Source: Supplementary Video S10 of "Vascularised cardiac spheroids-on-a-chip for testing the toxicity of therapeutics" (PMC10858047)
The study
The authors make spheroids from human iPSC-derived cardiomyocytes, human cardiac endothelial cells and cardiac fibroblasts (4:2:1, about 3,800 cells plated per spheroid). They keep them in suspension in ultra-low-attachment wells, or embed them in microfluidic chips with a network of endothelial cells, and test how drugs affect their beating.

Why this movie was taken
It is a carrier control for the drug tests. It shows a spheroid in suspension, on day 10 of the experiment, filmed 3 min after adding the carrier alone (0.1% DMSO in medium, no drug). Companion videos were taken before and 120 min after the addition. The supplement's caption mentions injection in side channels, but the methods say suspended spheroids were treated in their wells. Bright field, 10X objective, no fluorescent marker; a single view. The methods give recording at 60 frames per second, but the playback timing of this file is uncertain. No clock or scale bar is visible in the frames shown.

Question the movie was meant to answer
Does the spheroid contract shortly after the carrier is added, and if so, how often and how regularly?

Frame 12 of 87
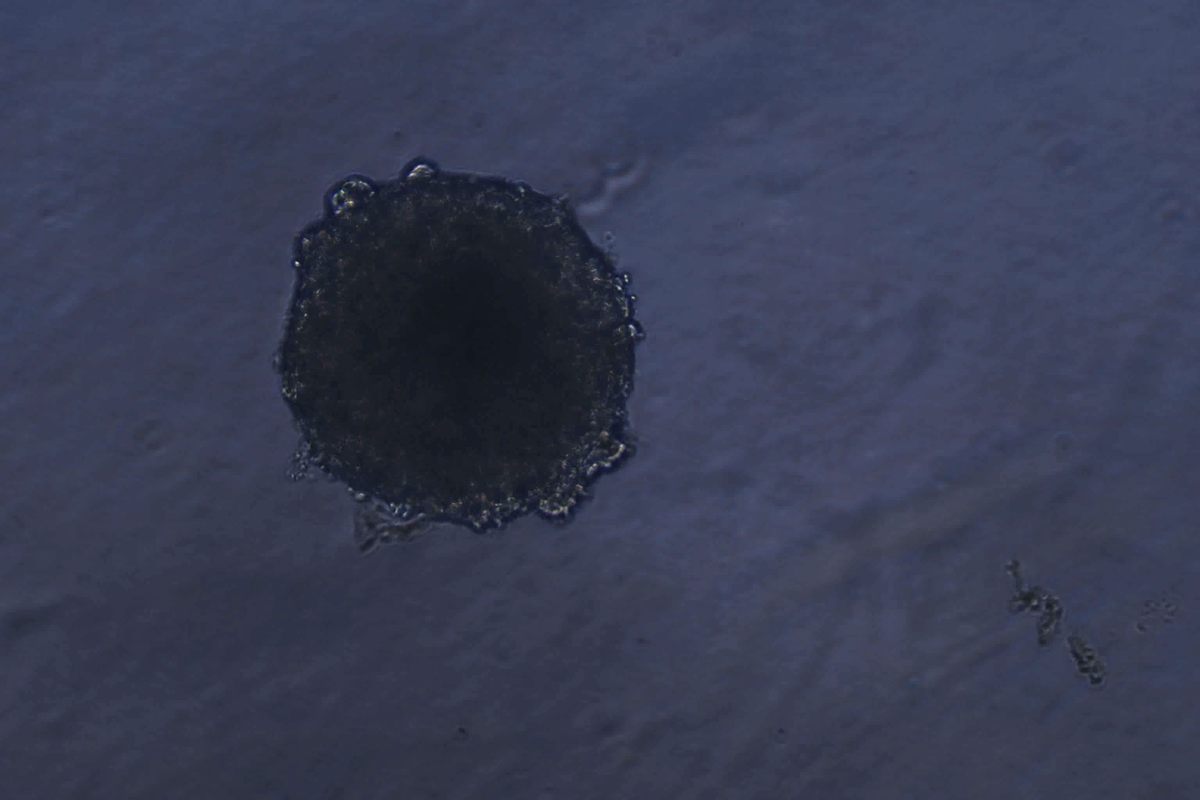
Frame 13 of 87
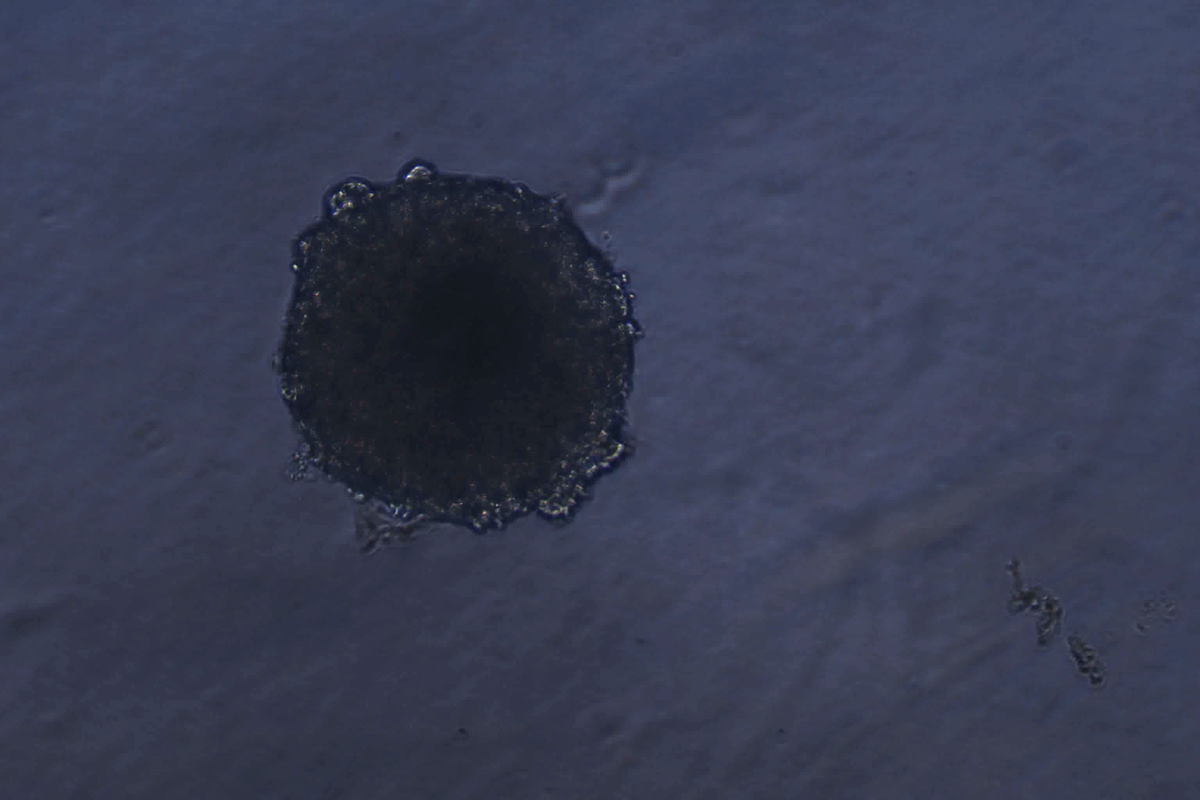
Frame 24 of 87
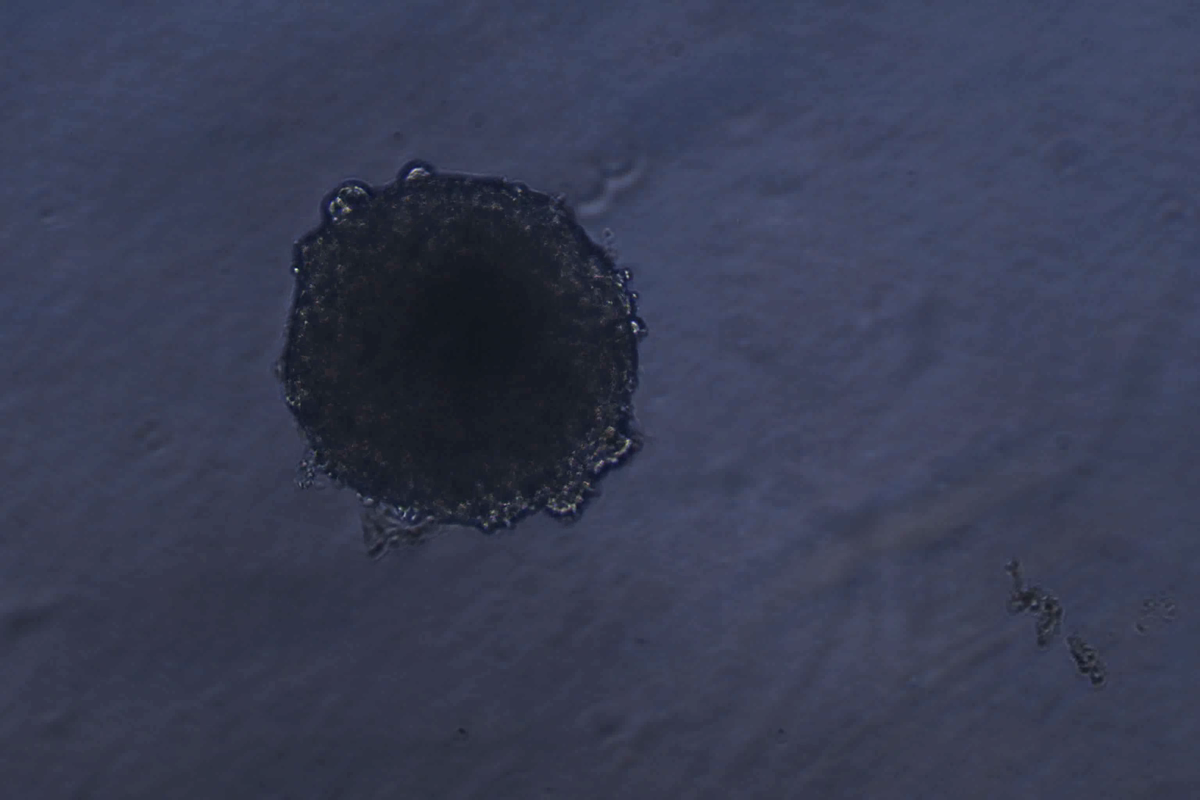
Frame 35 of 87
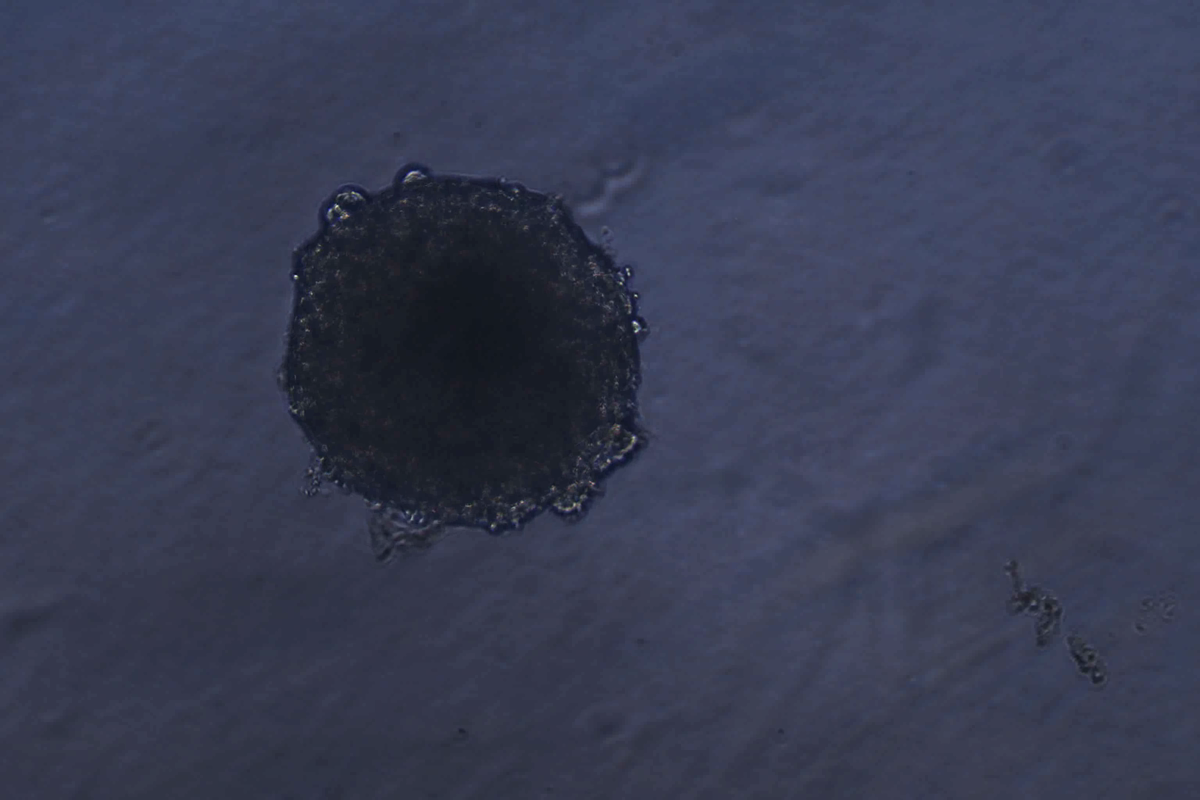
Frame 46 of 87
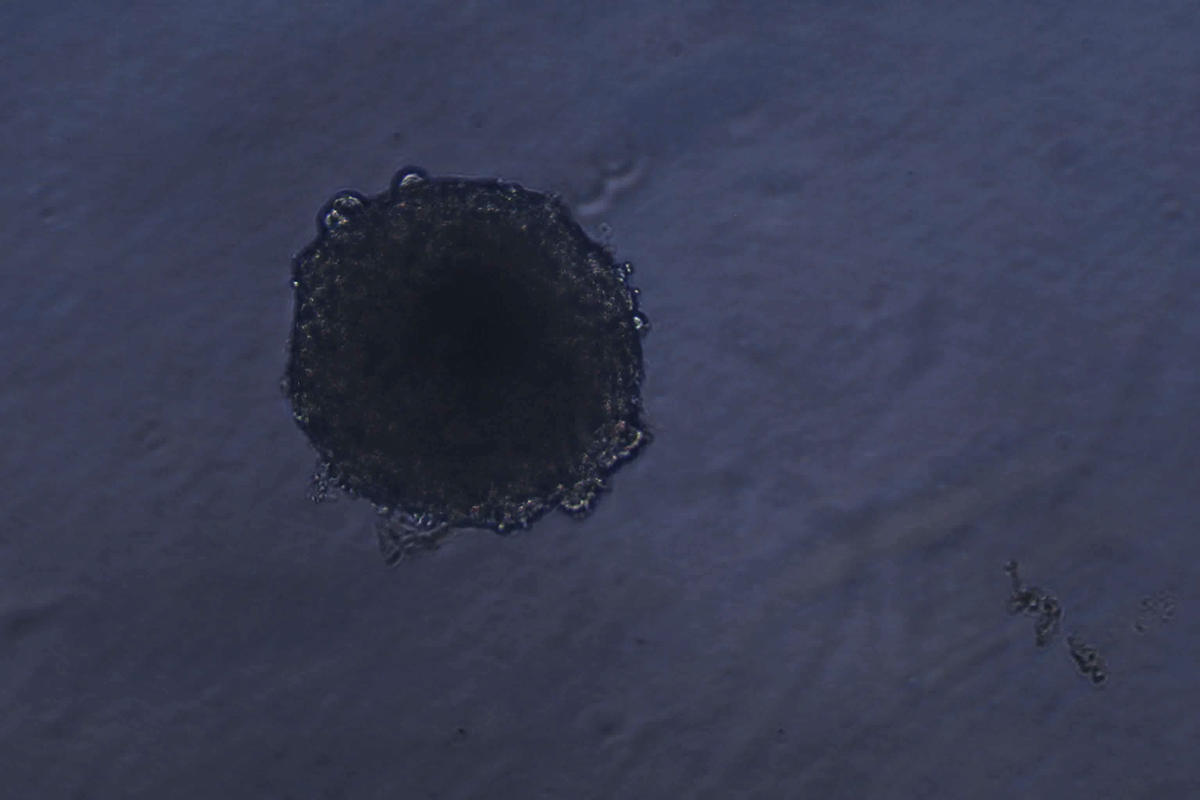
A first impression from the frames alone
The spheroid beats mainly by changing shape along one axis, not by shrinking evenly. The notes measure about 0.8-0.9% narrowing with about 0.5-0.6% lengthening at right angles, and only about 0.3% loss of outline area (measured at the first beat). A ball of randomly oriented cardiomyocytes would be expected to deform more evenly. A repeated preferred axis suggests partial alignment of myocytes, a contractile band or a stiffness difference (inference). The whole body turns about 14 degrees during the clip, so the movie offers a weak internal test: a tissue axis should turn with the body, while an imaging or well-contact effect should stay fixed in the field.

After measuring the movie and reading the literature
Each heartbeat repeats one tissue-locked, uneven pattern
In one movie, a free-lying ball of human heart cells twitches in nearly the same uneven pattern on all six beats measured, and the pattern turns with the ball as it slowly rotates, but it is a patchwork of local motions and not mainly a squeeze along one axis.

Not tested: the cause. One projected view, no stain and no depth series exist for this spheroid, so uneven contraction and out-of-plane rocking cannot be fully separated.

The reader was right that this spheroid does not shrink evenly, and wrong about what it does instead. In 6 of 6 beats the rim shows 1.8-2.0 px of non-rigid motion, against about 0.15 px at rest and 0.04-0.10 px in the non-beating S17. The edge moves inward on average by only 0.2-0.3% of radius.

The quoted strains do not hold. A planted -0.85/+0.55% strain is recovered almost exactly; the real early-phase beats give -0.4 to -0.5% on one axis and near zero on the other. Uniform strain explains only 6-10% of non-rigid rim motion in 6 of 6 beats, the three-lobed edge term beats the two-lobed in 12 of 12 fields, and the axis swings 21-49 deg within each beat. Against this, the early-phase axis is itself repeatable, and S9 and S15 have stronger axial strain, so the verdict on axes is for S10 only.

The reader's proposed test works. Across 12 of 12 phase-matched rim comparisons, the motion pattern matches best after turning by the body's own rotation; over the longest interval the peak is at -8 deg for 8.2-8.3 deg of turn, with correlation 0.98-0.99 against 0.78-0.87 unturned. A synthetic field-fixed motion peaks at 0. These comparisons share six beats and are not independent. The fitted late-phase axis alone did not follow the body, and the inner region discriminates weakly. Compression refreshes fall near beats, but same-group references agree.

Three of three other beating movies repeat their own uneven pattern. S11 and S9 agree with turning but rotate only 1.4-3.0 deg; S15 hardly turns. The claim therefore rests on one spheroid.

The likeliest cause, inferred, is uneven tissue: a day-10 suspended spheroid in Fig 4 has vimentin-rich edge patches. Rocking about an attached foot is the main rival: rim and interior move differently.

The paper counts and plots rates only and leaves amplitude to future work. Nearest opened papers are PMC8313529 and PMC7033479; neither shows a turning test in the passages read. Uneven contraction of a mixed-cell ball is unsurprising; only the turning test is added. Next: image at several depths at true frame rate, then stain the same spheroid.

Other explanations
1) Out-of-plane rocking about a body-attached foot or debris: rim and interior move differently in the same beat (11->13: rim (-1.50,-0.37) px, interior (-0.63,+0.77) px) and the body steps along at each beat; it would also turn with the body. Against it alone: mean inward edge movement in 12 of 12 fields. About 0.28 as main cause.
2) One dominant contractile axis or aligned band (reader): for it, the repeatable early-phase short axis (6 of 6) that drifts roughly with the body, and stronger axes in S9 and S15; against it in S10, 6-10% explained, axis swing in 6 of 6 beats, higher lobes larger. About 0.07 in S10.
3) Well-contact or imaging effect fixed in the field: contradicted by 12 of 12 rim comparisons and the synthetic control. About 0.02.
4) Codec or duplicate-frame artefact: timing coincidence is real, S17 flat across refreshes, same-group references agree. About 0.02.
5) Texture bias of optical flow that turns with the body: possible in the dark centre; one synthetic control argues against it at the rim. About 0.01 as main cause.

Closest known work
Nearest opened: PMC8313529 (passages), hiPSC-CM/fibroblast spheroids with image velocimetry of projected motion under plate compression. Same: a spheroid's beat treated as shape change, unequal contribution of cells. Differs: imposed compression, no map of a free spheroid's pattern and no turning test in passages read. PMC7033479 (opened, passages): CM/fibroblast spheroids, video motion analysis of the whole image that 'takes into account motion in all directions', giving amplitude and timing; direction is not resolved. PMC9579206 (opened, passages): MUSCLEMOTION amplitude, aligned myofibres at day 50 and later. PMC12141862 and PMC5618030: abstract openings only. Left as new: only the demonstration that the uneven pattern turns with a freely rotating spheroid. Five searches, so absence from print is not established.

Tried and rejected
Otsu mask and ellipse axes: disturbed by surface debris. Whole-body affine registration: residual 3-4 grey levels in beats against about 1 at rest. Outline Fourier shape and widths: jump with debris. Axis of each beat against body angle: ambiguous, replaced by whole-pattern matching. Automatic masks failed on S15 and S17; those rows discarded, hand-set ellipses used. In S15 the pair (61,63) fell between beats and was flat. Unaligned S10 correlation with beat 1 falls from 0.94 to 0.62 over the clip, recovered on turning. Frame rate: periods of about 10, 12 and 8 file frames in S9, S10, S11 against the paper's roughly 28, 26 and 40 beats/min suggest about 5 file frames/s (inference).

